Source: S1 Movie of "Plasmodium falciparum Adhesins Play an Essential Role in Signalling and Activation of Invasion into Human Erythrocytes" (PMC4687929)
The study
The authors change the cytoplasmic tail of PfRh4, a merozoite surface-binding protein (adhesin), in W2mef parasites and test what the tail does in invasion of human erythrocytes, using kinase assays, growth assays and live imaging.

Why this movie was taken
It is part of the live imaging of PfRh4 tail variants. The line is Rh4-mut4 tail, with four tail residues changed to alanine (S1667A, S1674A, Y1680A, Y1684A). Erythrocytes were treated with neuraminidase, which blocks use of sialic acid-containing receptors but not PfRh4 binding to its receptor CR1. Single greyscale panel, apparently transmitted light; no fluorescent marker is described. Filmed at 37°C on a settled layer of cells. Methods give 4 frames per second; the printed clock runs from -1.00 to 85.75 s over 279 frames, so spacing may not be even throughout. What time zero marks is not stated (possibly schizont rupture). No scale bar.

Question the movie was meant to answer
How do merozoites of this line behave when they contact neuraminidase-treated erythrocytes, does the erythrocyte surface deform and how strongly, and does any merozoite enter?

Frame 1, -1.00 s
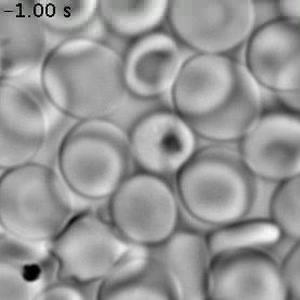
The system is a late-stage *P. falciparum* schizont among the uninfected erythrocytes its merozoites could invade. The infected cell is probably the small, rounded one at the centre of the layer: it holds a single compact dark clump, as expected for haemozoin, the crystallised haem left from digested haemoglobin, which gathers in one place by the time daughter merozoites are formed. Individual merozoites cannot be resolved inside it.

In other work, rupture scatters merozoites within about a second. Each then attaches, often deforms the erythrocyte, reorients its apex, forms a tight junction and enters, driven by its actomyosin motor. Here neuraminidase has removed the sialic acid that many receptors need, so entry should lean on PfRh4 binding CR1. The four tail alanines leave the extracellular binding region unchanged, so the test is whether the altered tail still supports strong deformation and entry after contact.

At this moment the infected cell is still intact, and I see no clear free merozoites. Its neighbours are mostly smooth discs, some with central dimples and one on edge, giving a resting baseline for deformation. One angular cell is already misshapen, so its outline is not evidence of merozoite contact; the black body near it may be pigment from an earlier rupture.

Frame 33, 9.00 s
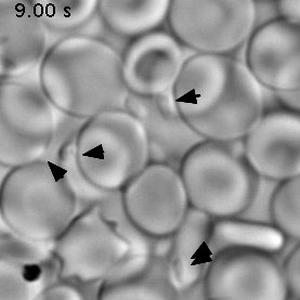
The schizont has ruptured and its merozoites are already meeting erythrocytes, which confirms that the central cell was the infected one. It was intact at -1.00 s, but by 0.50 s loose merozoites surround freed pigment, so time zero probably marks rupture. The pigment clump has gone from view by 4 s.

The merozoites the authors follow with arrowheads then disperse in different directions. Some lie over or beside the erythrocyte below the rupture site at 4 s, and others pass the left-hand neighbour and reach its far edge by about 7 s. A few micrometres per second is probably too fast for motor-driven gliding alone, so release force and fluid flow likely carry them.

Contacts so far look brief and weak: the lower erythrocyte is slightly dented at 0.50 s and somewhat ovoid later, but none is deeply wrapped or invaginated. Neighbours also shift into the vacated space, which could reshape them. No entry is visible, though 9 s is too early to call failure.

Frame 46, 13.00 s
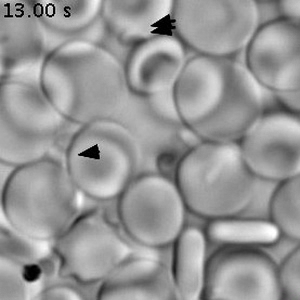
The merozoites are now splitting between passing contacts and at least one longer one, and the erythrocytes are beginning to change shape. One tracked merozoite crosses the small cupped erythrocyte between about 9.5 and 12.25 s, then lies near the cell above it by 13 s. That erythrocyte narrows and its dimple becomes a crescent, so adhesion is probably loading its membrane, but the grip does not hold. By contrast, the marker on the left-hand erythrocyte stays at the same edge for all 4 s, suggesting a more stable attachment, with no deep pit there.

The strongest change is in an unmarked erythrocyte right of the rupture site: from about 11.75 s its central dimple disappears and a bright crease spreads from its upper edge. Merozoite-driven folding is plausible, since small bodies lie beside it, but the cell could also be tilting. The dark-rimmed body on its left may be pigment returning to focus or a merozoite. I see no entry.

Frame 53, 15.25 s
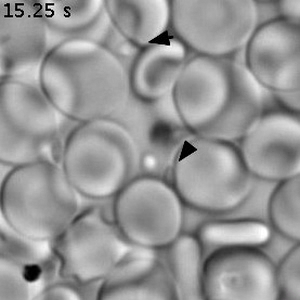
The erythrocyte right of the rupture site is being deformed in a rapid, reversible way rather than penetrated. Its crease shortens, shifts inward and fades by about 14.5 s; a broad, shaded bend then appears along its far side. A fold in the membrane and its spectrin skeleton, a merozoite crossing the face out of focus, or tilting could each explain this. From 14.5 s the authors mark its near edge, where thin curved contours suggest an attached merozoite. The dark body drifts off this cell and loses its pale centre, so it is unlikely to be the attached parasite; it could be freed pigment or a merozoite out of focus.

An unmarked merozoite also reaches the lower-right erythrocyte. A ring about 1.5 µm across appears at the edge of that cell's face at 13.5 s and lies over it beside bright creases by 15.25 s, which suggests adhesion with slight local folding and no deep pit.

Another marked contact persists between the small cupped erythrocyte and the cell above. The upper cell changes abruptly between 14.75 and 15.25 s, its dimple becoming off-centre, which fits a pull or a tilt.

The left-hand contact now looks less stable than I suggested: its marker is gone by 14.75 s and that erythrocyte remains smooth. No merozoite visibly enters.

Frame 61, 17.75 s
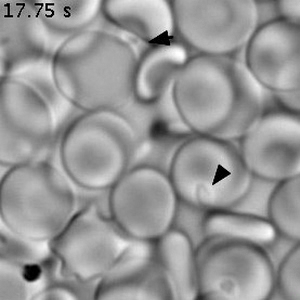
The marked merozoite is working across the right-hand erythrocyte while staying in contact, which looks more like active surface exploration than passive tumbling. It leaves the near edge between 16.0 and 16.5 s, appears over the cell's face, then shifts about a micrometre toward the lower margin by 17.75 s. A short curved contour links it to the edge and swings from sideways to downward, so the parasite is probably dragging a small membrane fold while its adhesins repeatedly bind and release. A merozoite turning above the membrane could look similar.

The erythrocyte's deformation is now local and shallow: the broad bend fades and its dimple returns near the top. I see no progressive constriction or shrinking, so no sign of entry.

At the upper contact, a small body remains beside the marker while the cell above turns kidney-shaped and the cupped cell narrows to a crescent. Neighbouring cells shift too, so flow or tilting may explain this as well as adhesion.

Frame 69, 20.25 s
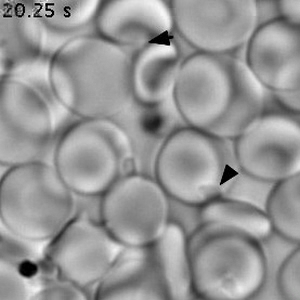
The marked merozoite keeps its hold on the right-hand erythrocyte but still does not enter. It stays near the lower margin until about 19.25 s, then moves toward the lower right edge, where a small fold and dark notch form by 20.25 s. The cell shifts and rounds up while its dimple recentres, so the parasite probably tugs only a small membrane patch and has not begun wrapping. Neighbours drift too, so flow may account for part of the movement.

A second loose body, unmarked and probably a merozoite about 1-1.5 µm across, settles into focus above the lower erythrocyte. It touches that cell's upper edge at 19.25-19.75 s, then lies in the gap beside the left-hand neighbour by 20.25 s. Neither cell visibly indents, which suggests weak or passing adhesion. The merozoite on the lower-right erythrocyte keeps its ring shape and shifts less than a micrometre while that cell slides about 1.5 µm across it, so it ends nearer the rim; the cell, more than the parasite, seems to be moving.

At the upper contact, the small body is no longer distinct by 20.25 s. The cupped cell reopens from its crescent, which favours tilting over sustained pulling there.

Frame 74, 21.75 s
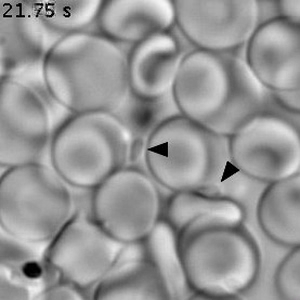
The marked merozoite now bridges two erythrocytes rather than entering one. Until 21.00 s it keeps its dark notch at the lower right edge of the right-hand cell. By 21.50 s that cell's face is smooth again and the parasite lies in the cleft against the edge-on cell below, whose upper side is concave under it. Adhesins may be holding both membranes, with the old fold relaxing elastically as the cells slide. However, the lower cell swings and shifts by 21.50 s, so its dumbbell profile may simply be a normal biconcave disc seen side-on, not a merozoite-made pit.

The authors mark the second body from 20.50 s, supporting its identity as a merozoite. It appears elongated, moves slightly up the gap, and becomes flanked by the left-hand and right-hand erythrocytes as the latter drifts toward it. Neither is clearly indented, so binding still looks weak. The upper contact's marker is gone by 21.75 s, with no entry seen there or elsewhere.

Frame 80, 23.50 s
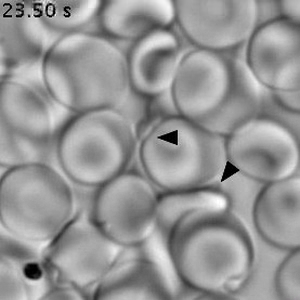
The two tracked merozoites are losing clear contacts rather than progressing to invasion. The one in the left-hand gap travels roughly 2 µm up between its flanking erythrocytes, changing from an upright elongated body to a compact, then oblique one, so it is probably rolling or pivoting. The neighbours close together behind it by 23.25-23.50 s, and squeezing or flow could move it as readily as its own motor. The right-hand cell's dimple shifts toward it, but without a pit, so tilt is as likely as adhesive pull. Just above it the dark body in the central gap pales, lengthens and sharpens by 23.25-23.50 s, which looks more like a merozoite coming into focus than solid pigment, unless one has replaced the other.

The other tracked merozoite is still visible as a flat body in the cleft at 22.00 s, then becomes indistinct by about 22.75 s. The edge-on cell's concavity flattens by 22.25 s and the cell slides sideways, so any indentation there was transient, though rotation of a biconcave disc explains it too. Loss from view is not evidence of entry.

The unmarked merozoite on the lower-right erythrocyte now lies at that cell's lower rim and puckers the membrane into a small, tight fold, a continuing contact about 9 s old.

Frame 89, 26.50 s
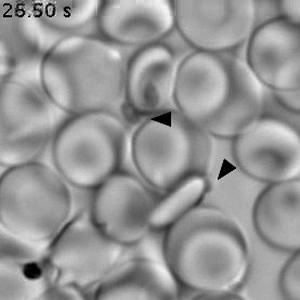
Two merozoites now lie together in the gap above the right-hand erythrocyte, and the cupped cell slides over one of them without being entered. From 23.75 s the tracked body leaving the cleft and a second, loop-like body sit side by side. The second looks compact by about 24.25 s, and both lie just below the cupped cell by 26.00 s. That cell then moves about 1.6 µm toward them by 26.50 s while the second body stays where it was, so the dark spot now over its lower end is overlap. The cell also lengthens, which tilting or adhesive pulling could cause.

The right-hand erythrocyte develops a small bright crease that travels from its dimple to its lower margin, where the cell tapers. This suggests local membrane strain, perhaps from pressure by the edge-on neighbour, which swings into a straight, oblique rod. That profile supports a rotating disc over a lasting merozoite-made pit, though a tiny dark knob at its tip could be the other tracked merozoite. On the lower-right erythrocyte the fold flattens as the merozoite reaches the extreme rim, leaving bright creases and a small dark knot; the contact has loosened or turned out of view rather than clearly ended.

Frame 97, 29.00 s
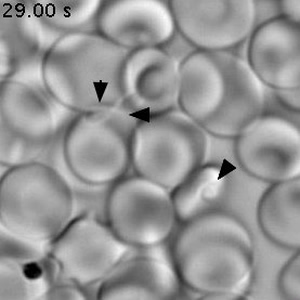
The edge-on erythrocyte now carries a merozoite at its side. The dark knob at its tip resolves into a small rounded body by 27.25 s, supporting its identity as a tracked merozoite. It lies against the cell's flank by 28.50 s, then appears partly cradled at 29.00 s as the straight rod abruptly broadens along its length with a shadow on its far side. That is what a disc beginning to turn face-on would show; adhesins may also pull a small patch of membrane around the parasite, but a local bend cannot be separated from the turn. The body remains outside or over the cell, so entry is not shown.

The merozoites in the upper gap separate: one moves to the margin between the large upper-left and left-hand erythrocytes, while the cupped cell draws back and rounds up, leaving the other at its lower edge by 28.50 s, outside the outline. The right-hand cell's crease and taper also relax as the edge-on neighbour pivots, supporting contact pressure as their cause.

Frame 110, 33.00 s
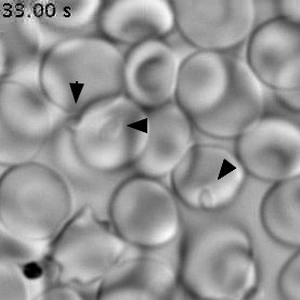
Two merozoites now engage the left-hand erythrocyte, which gives the strongest deformation so far in the upper group. One appears as an oval body on its upper margin at 29.50 s. By 30.25 s the other presses in from the gap, and bright folds between them make the rim heart-shaped. Adhesins probably pull membrane around both parasites. By 31.75 s the indentation has smoothed as the cell broadens, shifts more than a micrometre and overlaps its right-hand neighbour, so tilting contributes too. One merozoite then lies over the cell's face and fades by 33.00 s, while the other stays as a small knob at the upper left edge. Fading may be only a focus change: I see no constriction or vacuole to suggest entry.

The edge-on erythrocyte opens into a face-on disc, which confirms that it is rotating. Its merozoite shifts only about a micrometre as the disc opens around it, stays within the outline near the lower rim and keeps a tiny loop-like fold, suggesting persistent adhesion without deep wrapping.

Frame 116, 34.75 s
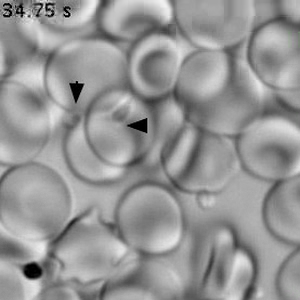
The merozoite that faded over the left-hand erythrocyte is still engaged at its surface. It sharpens again from 34.00 s as a compact dark body beside bright creases near the upper margin, so its fading was a focus change rather than entry. The creases suggest adhesins are pulling up a small membrane fold, with no pit closing around the parasite. The other merozoite stays in the gap as the cell slides about a micrometre away, so its grip on that cell has probably failed; it now lies beside the large upper-left cell and a disc underneath.

The lower merozoite's loop gives way to a body outside the rim by 34.25 s. Its erythrocyte shifts upward about 1.5 µm while the parasite stays nearly still, yet a small notch joins them, suggesting a persistent tether without wrapping. The broad band across this cell appears as the right-hand erythrocyte narrows and slides against it, so overlap or compression explains it better than adhesion. At the lower right, two stacked discs are turning on edge together, which gives a ridged look. A small dark knot remains at their outer rim, where the unmarked merozoite had reached the edge, so that contact may persist.

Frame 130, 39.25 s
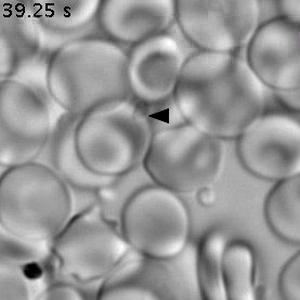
The merozoite on the left-hand erythrocyte is losing its place on the cell's face without entering. From 34.75 to 37.00 s its bright crease shortens and moves to the upper margin. By 39.25 s a small dark body lies at the upper right rim, in the gap below the cupped cell. The erythrocyte slides about a micrometre the other way and its dimple returns as a broad crescent, so the fold probably relaxed as adhesins let go or the parasite crept outward. Tilting could also carry it to the edge. The other upper merozoite becomes indistinct, and its marker is gone by 38.50 s.

The lower merozoite moves less than half a micrometre, staying as a rounded loop while its erythrocyte slides sideways. The notch disappears, yet that cell's rim still runs down to the parasite, so some grip may remain. Its stillness while the cell moves suggests that something else, perhaps the dish, also holds it. The right-hand erythrocyte has meanwhile slipped on edge under its neighbours and only a bright patch of it probably shows. An unmarked, merozoite-sized body appears near the angular cell from about 37.00 s, with no clear indentation. At the lower right, the two edge-on discs keep a small dark body at their outer rim, probably the unmarked merozoite still in contact.

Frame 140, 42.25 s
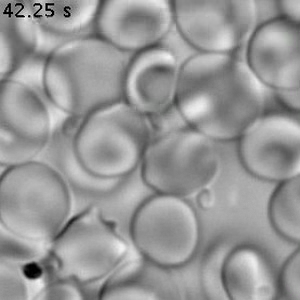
The marked merozoite is moving off the left-hand erythrocyte's rim into the gap between three cells, still without entering. It blurs from 39.75 s, then resolves by 41.75-42.25 s as a thin, oblique body about 2 µm nearer the lower merozoite's erythrocyte, assuming it is the same parasite and not a sliver of membrane. The cupped cell slides over a micrometre into that gap and flattens on its right side against its large neighbour, so crowding could squeeze the merozoite along as readily as its motor. No pit forms around it, which suggests loose adhesion.

A small rounded body comes into focus from about 41.50 s between the large upper-left and left-hand cells. It is probably the second upper merozoite, so its earlier loss was likely defocus, not entry.

The lower merozoite stays put as a hook-like loop at the rim of the same erythrocyte while other cells shift, so it may be held by the substrate as well as by that membrane. One edge-on lower-right disc opens into an oval, supporting rotation; the merozoite-sized body at its edge is carried over the disc's margin as it opens, without a visible pit.

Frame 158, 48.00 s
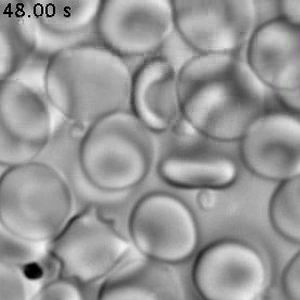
The upper merozoite stays caught between erythrocytes, touching their edges without deforming them deeply. The thin oblique body fades along the left-hand cell by about 44.25 s, and from 45.25 s a compact one lies where the cupped cell meets its large neighbour. It is probably the same parasite, turned and shifted, though another could have come into focus. The large neighbour's bright patch lengthens into a curved crease as contact continues. Adhesive pulling could do this, but the right-hand erythrocyte, which slipped beneath, could show the same way when seen on edge.

The erythrocyte beside the lower merozoite flips from face-on to a smooth edge-on rod, mostly between 46 and 48 s, with the parasite still at its lower side. The merozoite stays within about 0.3 µm through this turn, which favours anchorage to the substrate; the rim remaining against it would also fit continued adhesion at that spot. No pit forms in the rod. The second upper merozoite also shows no pit.

The lower-right oval opens into a dimpled disc by 44.25 s, confirming rotation. The body over its edge is lost from view then, but nothing suggests entry.

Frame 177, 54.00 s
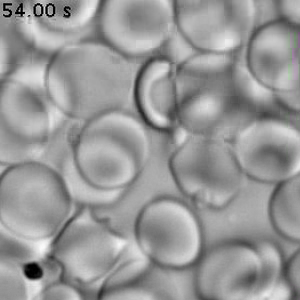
The lower merozoite is still held against the same erythrocyte, which now puckers around it without yet taking it in. The edge-on rod drops onto the parasite by 49.75 s, then swings open between about 50 and 53 s into a broad, angular disc, while the merozoite moves only about half a micrometre and ends up inside the cell's outline near its lower rim. A notch with bright lobes flanks it from 50.75 s, and by 54.00 s that margin is crumpled into small folds and the body is harder to make out. This cell has now turned face-on, edge-on and face-on again with its rim at the same merozoite, so adhesins may be gripping and gathering the membrane there, though a flipping disc settling over an anchored parasite could also buckle. Grip on the dish and grip on the cell may both be acting. Overlap is not entry, and no constriction shows.

The upper merozoite stays wedged below the cupped cell. The large neighbour's crease shrinks to a rounded patch, favouring tilt or a cell moving beneath over sustained pulling. The second upper merozoite remains beside the left-hand cell without a pit.

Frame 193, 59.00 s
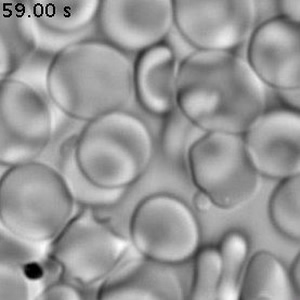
The erythrocyte that puckered around the lower merozoite now relaxes, leaving the parasite outside, so the overlap at 54.00 s was not the start of entry. By 54.75 s a rounded body about 1.5 µm across projects from the notch. The surrounding folds flatten between about 55.5 and 57.25 s, and by 59.00 s the dimple is back and only a shallow concavity faces the parasite. Elastic recoil of the spectrin-supported membrane probably smooths the rim as the cell slides roughly 2 µm away from the left-hand neighbour. The merozoite hardly moves yet still touches the rim, which fits residual adhesion plus substrate anchorage, without a detectable invasion pit. A tiny speck inside the rim is too small to be a whole merozoite.

The upper merozoite is no longer distinct as its large neighbour shifts down and a blurred cell appears below the cupped one; that is probably masking, not entry. The second upper contact shows only a curved outline, without a pit. The lower-right disc turns edge-on, again by rotation.

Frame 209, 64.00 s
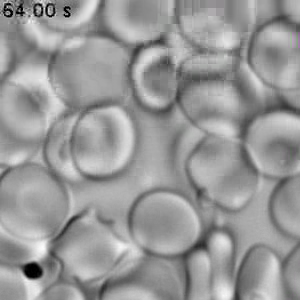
The second upper merozoite is being overlapped by an erythrocyte without entering it. It sharpens at 59.75 s as a dark oval body about 1.5 µm across beside the left-hand cell, then is partly hidden. From about 62.25 s it lies within the outline of the disc underneath. That disc swings round from below while the parasite hardly moves, so overlap explains its position better than penetration, and no pit or constriction forms. The left-hand cell slides about a micrometre with its dimple turning sideways, probably passive tilting as its neighbours crowd together.

The lower merozoite stays near the rim of the erythrocyte that puckered around it, but its round outline breaks up after 60.5 s. By 64.00 s a small dark notch marks the contact, perhaps renewed membrane tugging or a turned parasite; compression now limits such fine detail. A smaller, pale body appears just below it at about 60 s and drifts about 2 µm to the tip of an edge-on disc by 64.00 s, probably debris or another merozoite out of focus.

The blurred cell moves clear of the gap below the cupped cell and exposes no merozoite, which weakens my masking explanation. That parasite has probably drifted or left focus.

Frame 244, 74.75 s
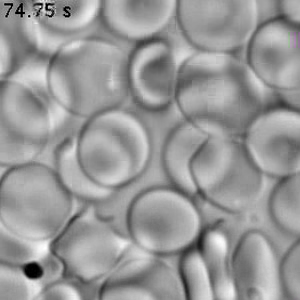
The two remaining tracked merozoites stay at erythrocyte edges without entering. Beside the left-hand cell, the disc underneath slides down and away while the second upper merozoite stays nearly still. By 73.00-74.75 s it sits as a small hooked body at that disc's upper rim rather than inside its outline, confirming that its position at 64.00 s was overlap. The new crescent across the left-hand cell follows the disc's edge beneath, so stacking explains it better than membrane pulling.

At the lower merozoite's erythrocyte, the dark notch persists and a small rounded body lies just outside the rim at 71.00 s, probably the parasite turning in and out of focus. The formerly blurred neighbour, probably the right-hand erythrocyte that had slipped from view, comes into focus and slides under this cell by 74.75 s, so the notch now lies where two rims meet. Crossing membranes could make this knot as readily as adhesive tugging. The rim stays angular, with no deepening pit or constriction.

A bright speck sharpens in the central gap at 69.50 s and is gone by 73.00 s, perhaps a free, out-of-focus merozoite or debris. Small dark bodies also appear around the tips of the edge-on discs at the lower right, none indenting a cell.

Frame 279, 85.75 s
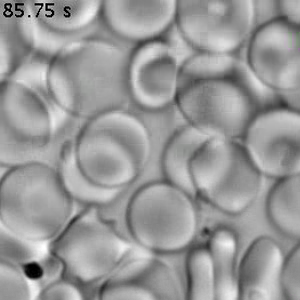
The two tracked merozoites end the movie outside the erythrocytes. The lower one stays where the rim of the cell it has touched for most of the movie crosses that of the neighbour beneath, changing from a knot to a blurred body just outside by 78.50 s and a compact dark body by 85.75 s. The rim softens around it without a deepening pit, suggesting lasting adhesion without a visible move to tight-junction entry. The upper one remains a small hook at the underlying disc's edge.

Another dark body, under about 1 µm, shifts around the tip of an edge-on disc and then into the adjoining gap. It causes no indentation and may be debris or a merozoite. The dark band crossing the large right-hand neighbour of the cupped cell moves and softens, probably through tilting or overlap.

Altogether, these merozoites bind and deform erythrocytes shallowly and reversibly, and I see none enter. Nor does any contacted cell become spiky, which follows most invasions in other work, starting about half a minute after entry is complete (PMC4344246). Without a control here, the movie alone cannot assign this failure to the altered tail.

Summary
A *P. falciparum* schizont releases merozoites that must grip an erythrocyte, reorient and form a tight junction before their motor can drive entry. The infected cell is intact at -1.00 s and has ruptured by 0.50 s. Its merozoites disperse by release force and flow, with contacts brief at first. From about 14.5 to 21 s one merozoite works across the right-hand erythrocyte, tugging a small fold and notch at its lower edge (20.25 s). An unmarked one meets the lower-right erythrocyte at 13.5 s, puckers its rim at 22.5-24 s and probably stays at that edge until about 44 s. At 29.50-31.75 s two merozoites press on the left-hand erythrocyte and make its rim heart-shaped, the strongest upper-group deformation, before it smooths. The lower merozoite stays against one erythrocyte from about 27 s to the end. That cell opens face-on (29-33 s), turns edge-on (48 s) and opens again, puckering around the nearly still parasite at 50-54 s, then relaxes by 59 s with the parasite outside. By 85.75 s the two parasites still followed lie at erythrocyte edges. Much of the larger shape change is passive turning and overlap of discs.

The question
Merozoites of this line bind neuraminidase-treated erythrocytes, one of them for nearly a minute. They indent or fold the membrane weakly to moderately and reversibly, best seen at 20.25, 22.5-24, 30.25 and 50-54 s. None visibly enters: no deepening pit, constriction or vacuole appears, and overlaps such as 26.50, 54 and 64 s resolve with the parasite outside. In other work the steps before entry average 9-13 s and entry itself 10-11 s (PMC4344246), so the longest contact here had ample time. In the study's companion movie of the wild-type tail, deformation is also not strong, yet the authors report entry; there a marked body stays within one erythrocyte's outline at about 40-48 s and the cell later rounds up. Set against that movie, the difference here is in entry rather than in strength of deformation. Tilting confuses deformation strength, other merozoites left view, entry after 85.75 s is possible, and one rupture of each line cannot show that the tail mutation is responsible.

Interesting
The lower merozoite stays within about 0.3 µm from 31 to 48 s and about 1 µm to 59 s, while the erythrocyte touching it slides and turns over twice with its rim at the same point. It may be gripping both dish and cell, so that adhesion to the dish competes with entry. I am moderately confident it is anchored. Non-adhesive coatings and fluorescent merozoites would test this.

Some merozoites meet several erythrocytes in succession, and others hold one for tens of seconds; in both cases folds relax (about 21 and 54-59 s). Binding may fail to mature into a junction, although moving erythrocytes could also break contacts. Confidence is low to moderate. Labelled rhoptry neck protein and apical calcium imaging, compared with wild type, could show where progress stops.

No contacted erythrocyte visibly becomes spiky. In other work that response accompanies rhoptry release even when R1 peptide blocks junction formation and entry (PMC4344246), so these contacts may stop before rhoptry discharge. Confidence is low because the movie is short. Longer filming with a calcium dye, comparing wild-type and mutant tails with R1 present, would help.

